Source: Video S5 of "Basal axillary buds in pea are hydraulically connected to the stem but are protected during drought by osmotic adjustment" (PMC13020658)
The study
The authors use fixed time-lapse cameras (optical dendrometers) to follow the size of the axillary bud at node 2 and the adjacent stem in garden pea (Pisum sativum cv. Torsdag), in well-watered and droughted plants. Changes in profile area are used as a proxy for growth and turgor.

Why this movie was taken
It shows one droughted replicate, D2. The stipules at node 2 were cut off on day 14 after sowing to expose the bud. Water was withheld from day 20 and the plant was rewatered on day 50; the D2 label turns blue upon rehydration. Single view in profile, no fluorescent marker: stem, bud, and a fixed black paper strip as reference to correct for thermal expansion of the camera. Dendrometers recorded every 5 min, under 12 h light and 12 h dark. The number at top left, 17 to 53, appears to be plant age in days. No scale bar; the movie's frame spacing is not stated.

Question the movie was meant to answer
How do the sizes of the bud and the adjacent stem change, if at all, over days and nights, during drought and after rewatering?

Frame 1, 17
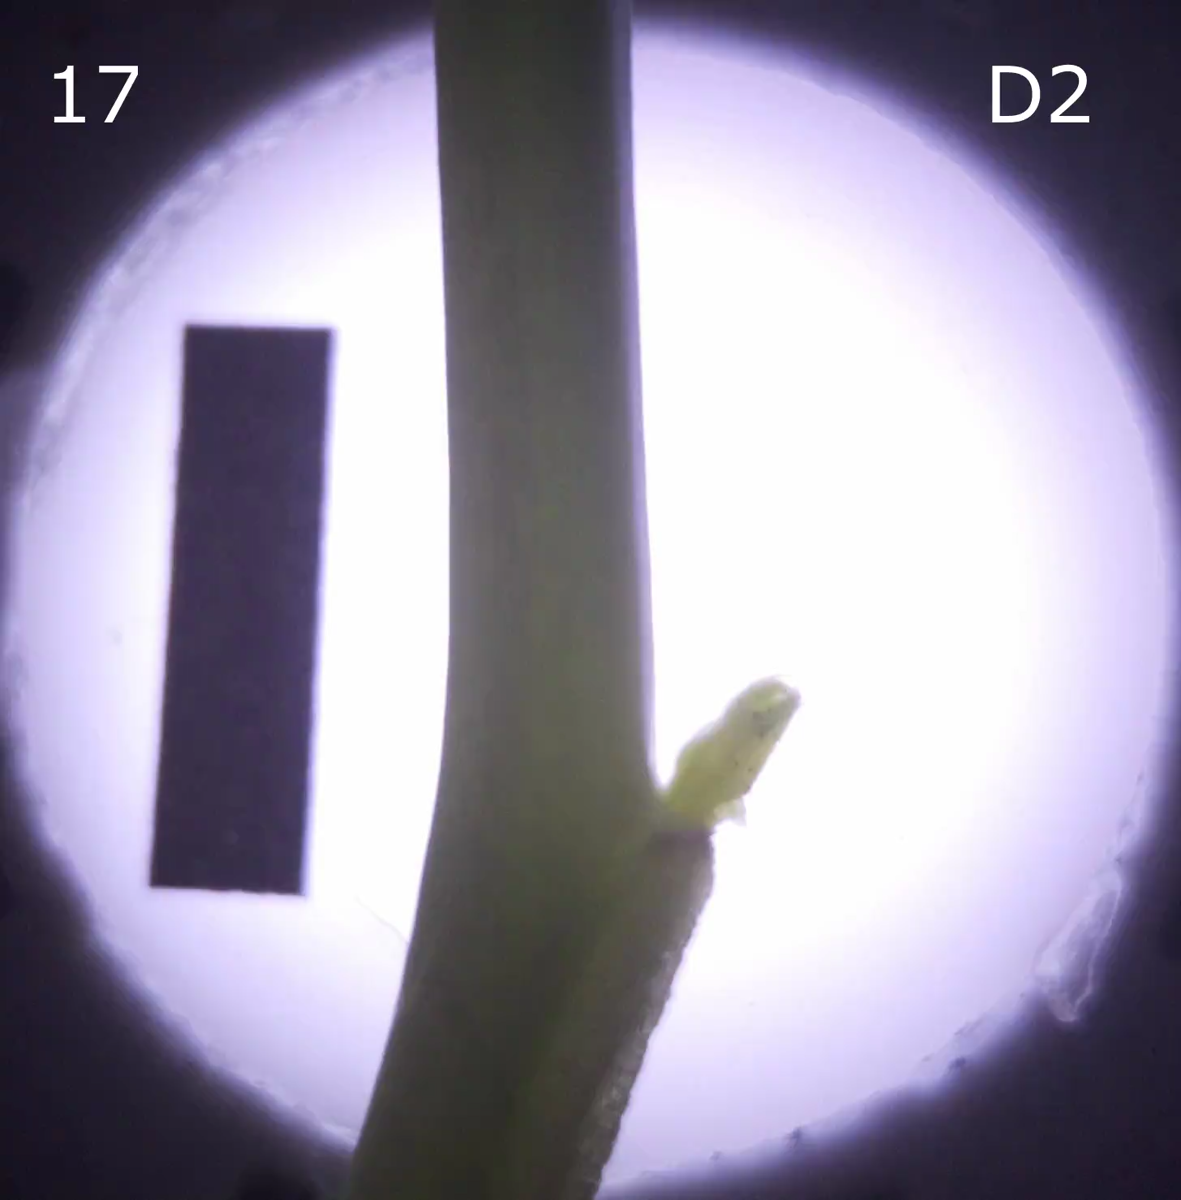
The system is a lateral shoot in waiting: the axillary bud at node 2 of a pea plant, joined to the main stem that supplies it. Inside the bud, a small meristem is wrapped in young leaf primordia. In intact peas such basal buds usually stay dormant, held back by auxin from the shoot tip, strigolactones and competition for sugar. The stem carries water in xylem under tension, and its living cortex and pith swell or shrink as they exchange water with that stream. Stems therefore typically contract by day, when leaves transpire, and refill at night. The drought will test whether the bud loses turgor along with the stem or is buffered from it, and whether either recovers or grows on rewatering.

At day 17 the plant is still watered, three days before water is withheld. The stem is broad, with smooth, unwrinkled flanks, consistent with turgid tissue. The bud is shorter than the stem is wide and stands out from the axil above a ragged edge, probably where the stipules were cut on day 14. It is pale because light passes through its thin tissue, and its tip looks closed, with no expanded leaves. One frame cannot show whether it is dormant or growing slowly.

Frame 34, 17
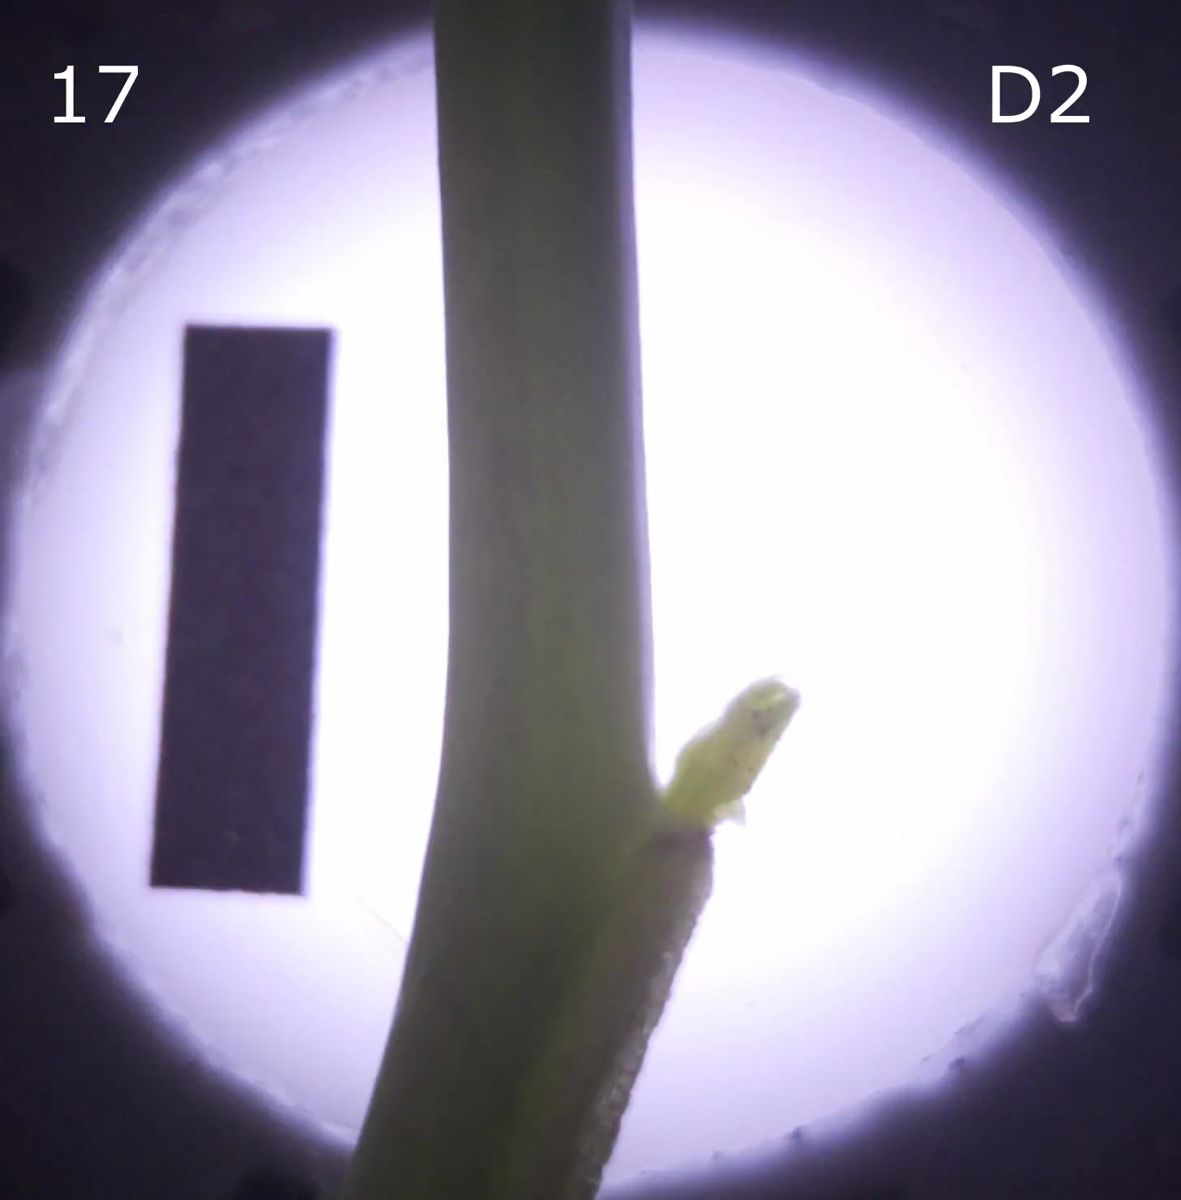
The watered plant is holding its water balance within day 17: neither stem nor bud visibly changes size. The stem flanks keep the same outline and stay smooth, so water uptake is probably keeping close pace with transpiration, and the cortex and pith are neither draining nor filling enough to move the stem surface. Any daily swing in a turgid pea stem may simply be too small to see by eye, which is why the authors measure area.

The bud keeps its length, angle and closed tip, with no leaf emerging. A released pea bud can elongate measurably within hours, so this stillness leans toward dormancy or very slow growth. The interval is less than a day, though, and too short to settle it. It does give a baseline of stable, hydrated tissue against which later drought shrinkage can be judged.

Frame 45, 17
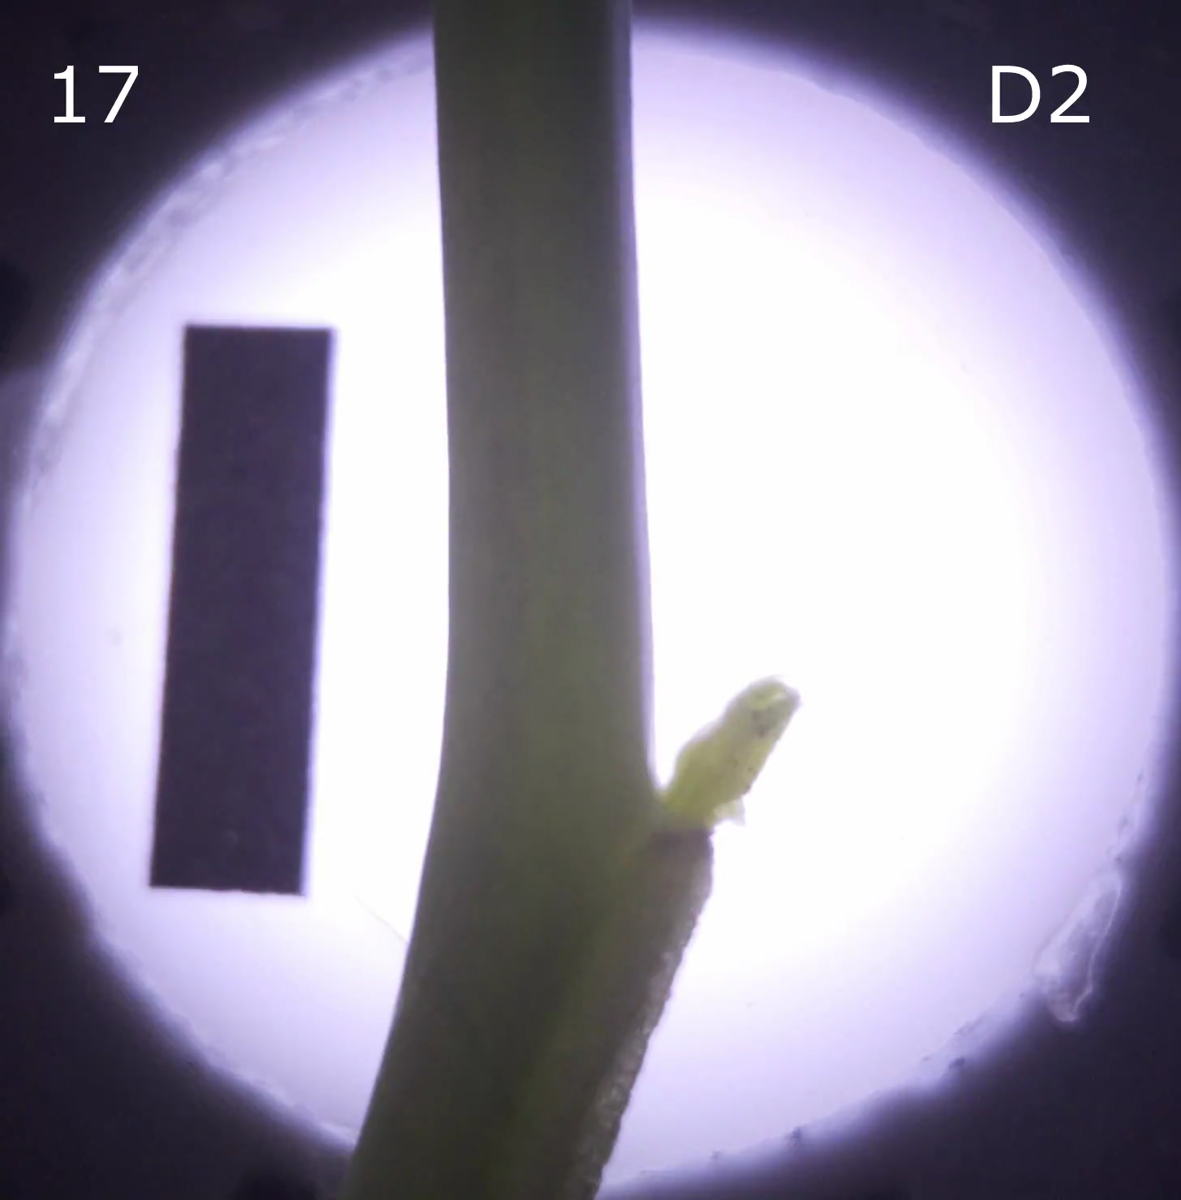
The watered plant stays in water balance through this further part of day 17, and neither organ visibly changes size. Both stem flanks keep their spacing and remain smooth, so the cortex and pith show no net loss or gain of water that the eye can detect. The bud keeps the same length, angle and closed tip, with no young leaf pushing out.

This adds a little weight to the view that the bud is dormant or growing very slowly, since a released bud would be expected to lengthen. It does not prove dormancy, because the interval still lies within one day. Unchanged size also cannot show whether the bud and stem share the same turgor: a bud well supplied with water can stay still if hormones or sugar supply keep its cell walls from yielding and its cells from dividing.

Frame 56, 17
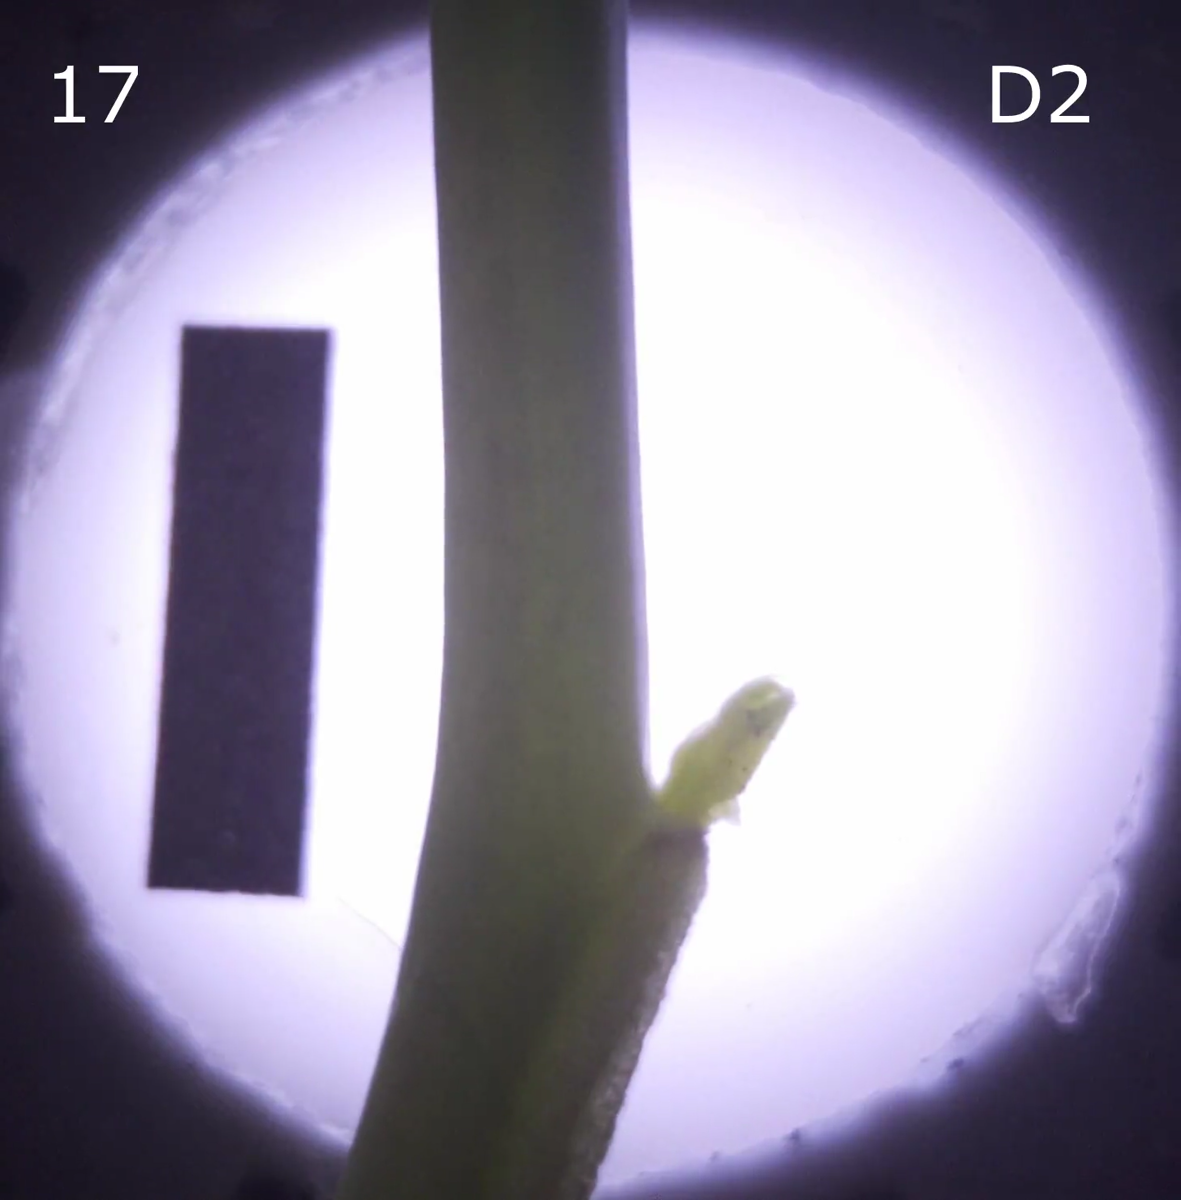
The watered plant still shows no visible net change in tissue water. The stem keeps its width to within about 0.3% and its flanks stay smooth, and the bud keeps its length, angle and closed tip. Stem and bud have stepped sideways together, toward the paper strip. The strip steps the same way but only about half as far, so camera movement, perhaps thermal expansion as the lights come on, explains part of the shift; the rest is probably a slight lean of the whole shoot. Both flanks move nearly equally, so it is not shrinkage of one side.

The stem's cortex and pith are therefore probably still turgid, with any water lost to transpiration either replaced or too small to move the surface visibly. The bud gives no sign of outgrowth, which remains compatible with dormancy or with growth too slow to see within one day. With both organs steady, the frames cannot yet show whether the bud's water status follows the stem's; that needs a change in supply or demand large enough to move at least one of them.

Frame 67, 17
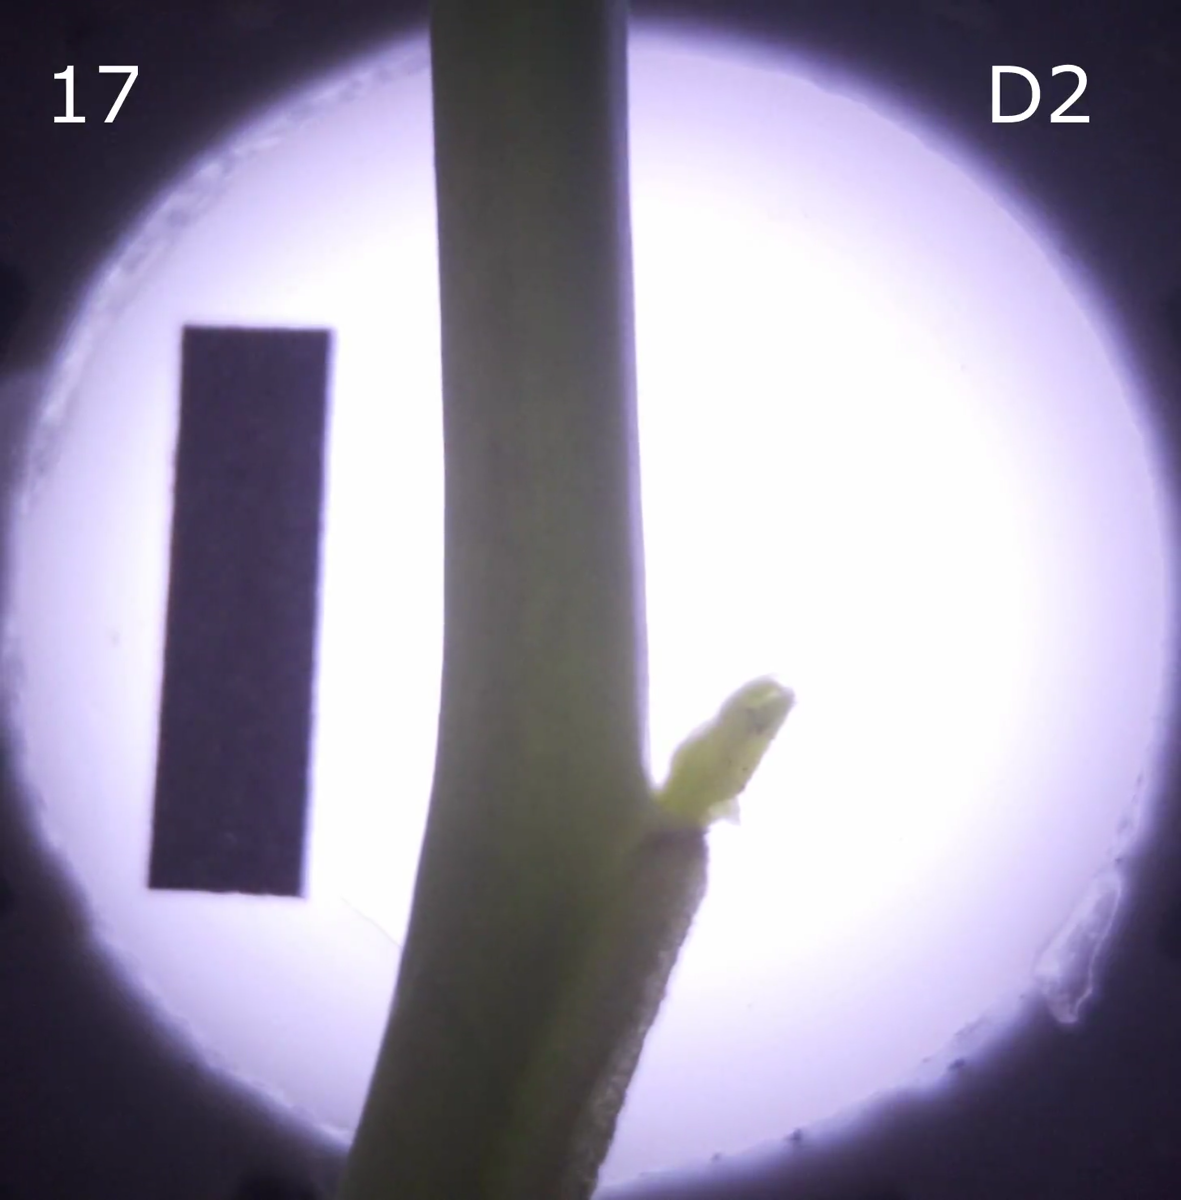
The plant, still watered, remains in steady water balance, with no visible change in stem or bud size. The stem flanks stay smooth and equally spaced, so its cortex and pith show no net water loss or gain large enough to move the surface. The bud keeps its length, angle and closed tip. The slight displacement is in the reference strip, about as large as any seen in the plant, so it does not indicate swelling, shrinkage or bending.

Stillness in both organs means that any growth or turgor change over this interval is below what the eye can resolve. The bud is probably dormant or growing very slowly, but because day 17 has not ended, this adds little new evidence. Nor does it show whether bud and stem exchange water closely, since neither has yet been visibly perturbed.

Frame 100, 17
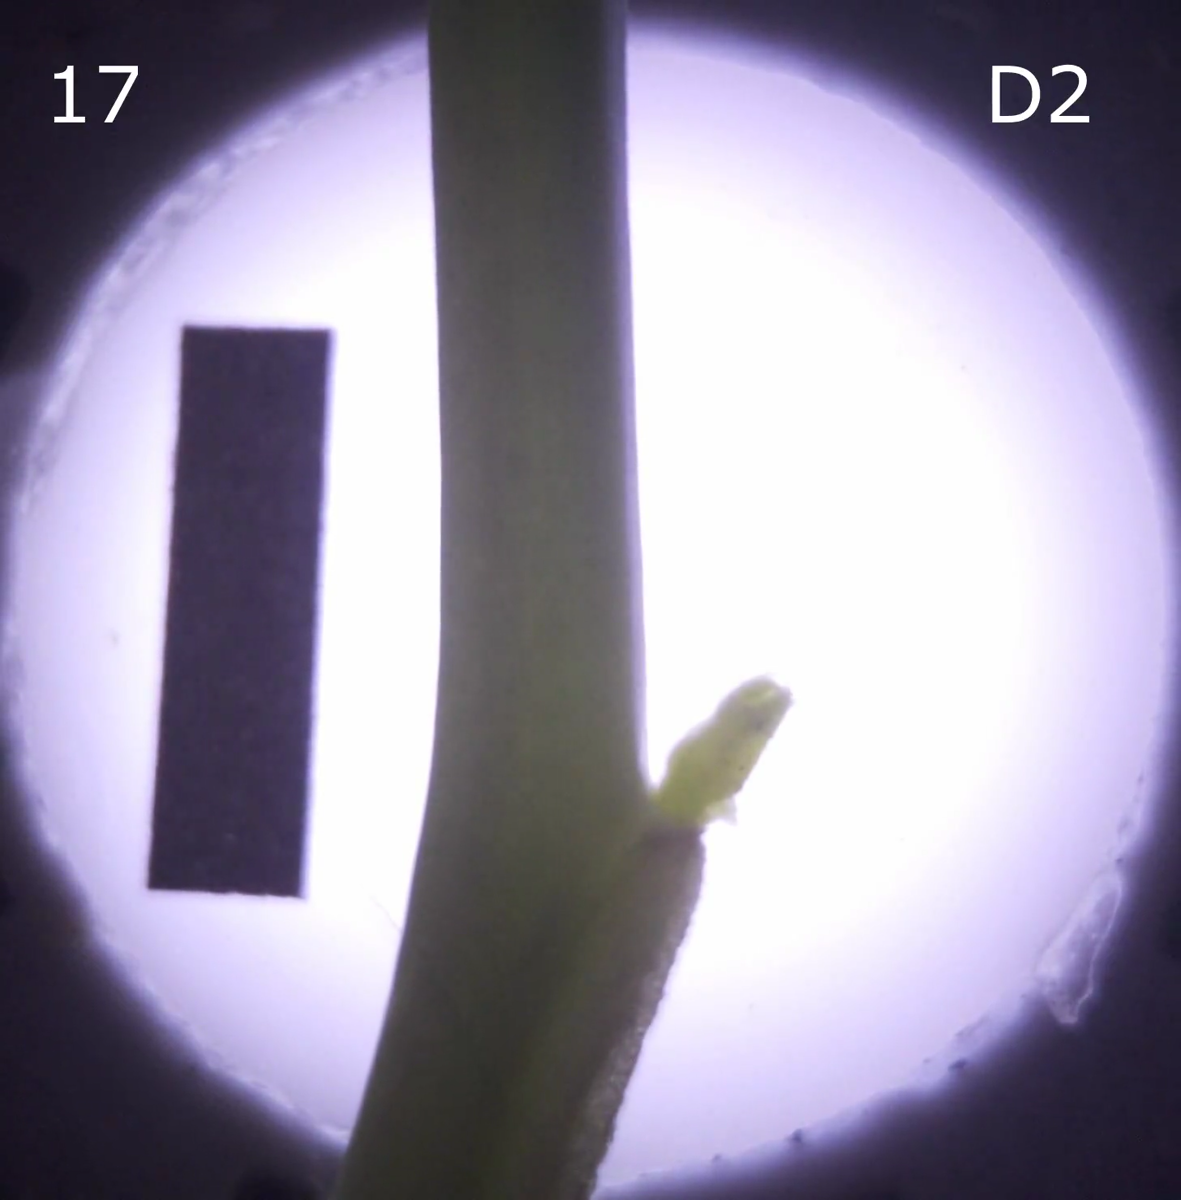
The watered plant still holds its water balance, and neither organ visibly changes size. The stem's two flanks keep their spacing, so the cortex and pith show no net water gain or loss that the eye can detect. The bud keeps its length and closed tip, with no young leaf emerging.

Stem and bud do move very slightly together toward the paper strip while the strip stays almost still. This small displacement therefore probably belongs to the shoot, unlike the earlier shared drift. Both flanks and the bud move by nearly the same amount, which argues against shrinkage on one side or bud outgrowth. A slight lean of the whole shoot, perhaps as its upper part grows or shifts its load, would explain it, but the cause cannot be seen here. The bud's stillness remains compatible with dormancy or very slow growth.

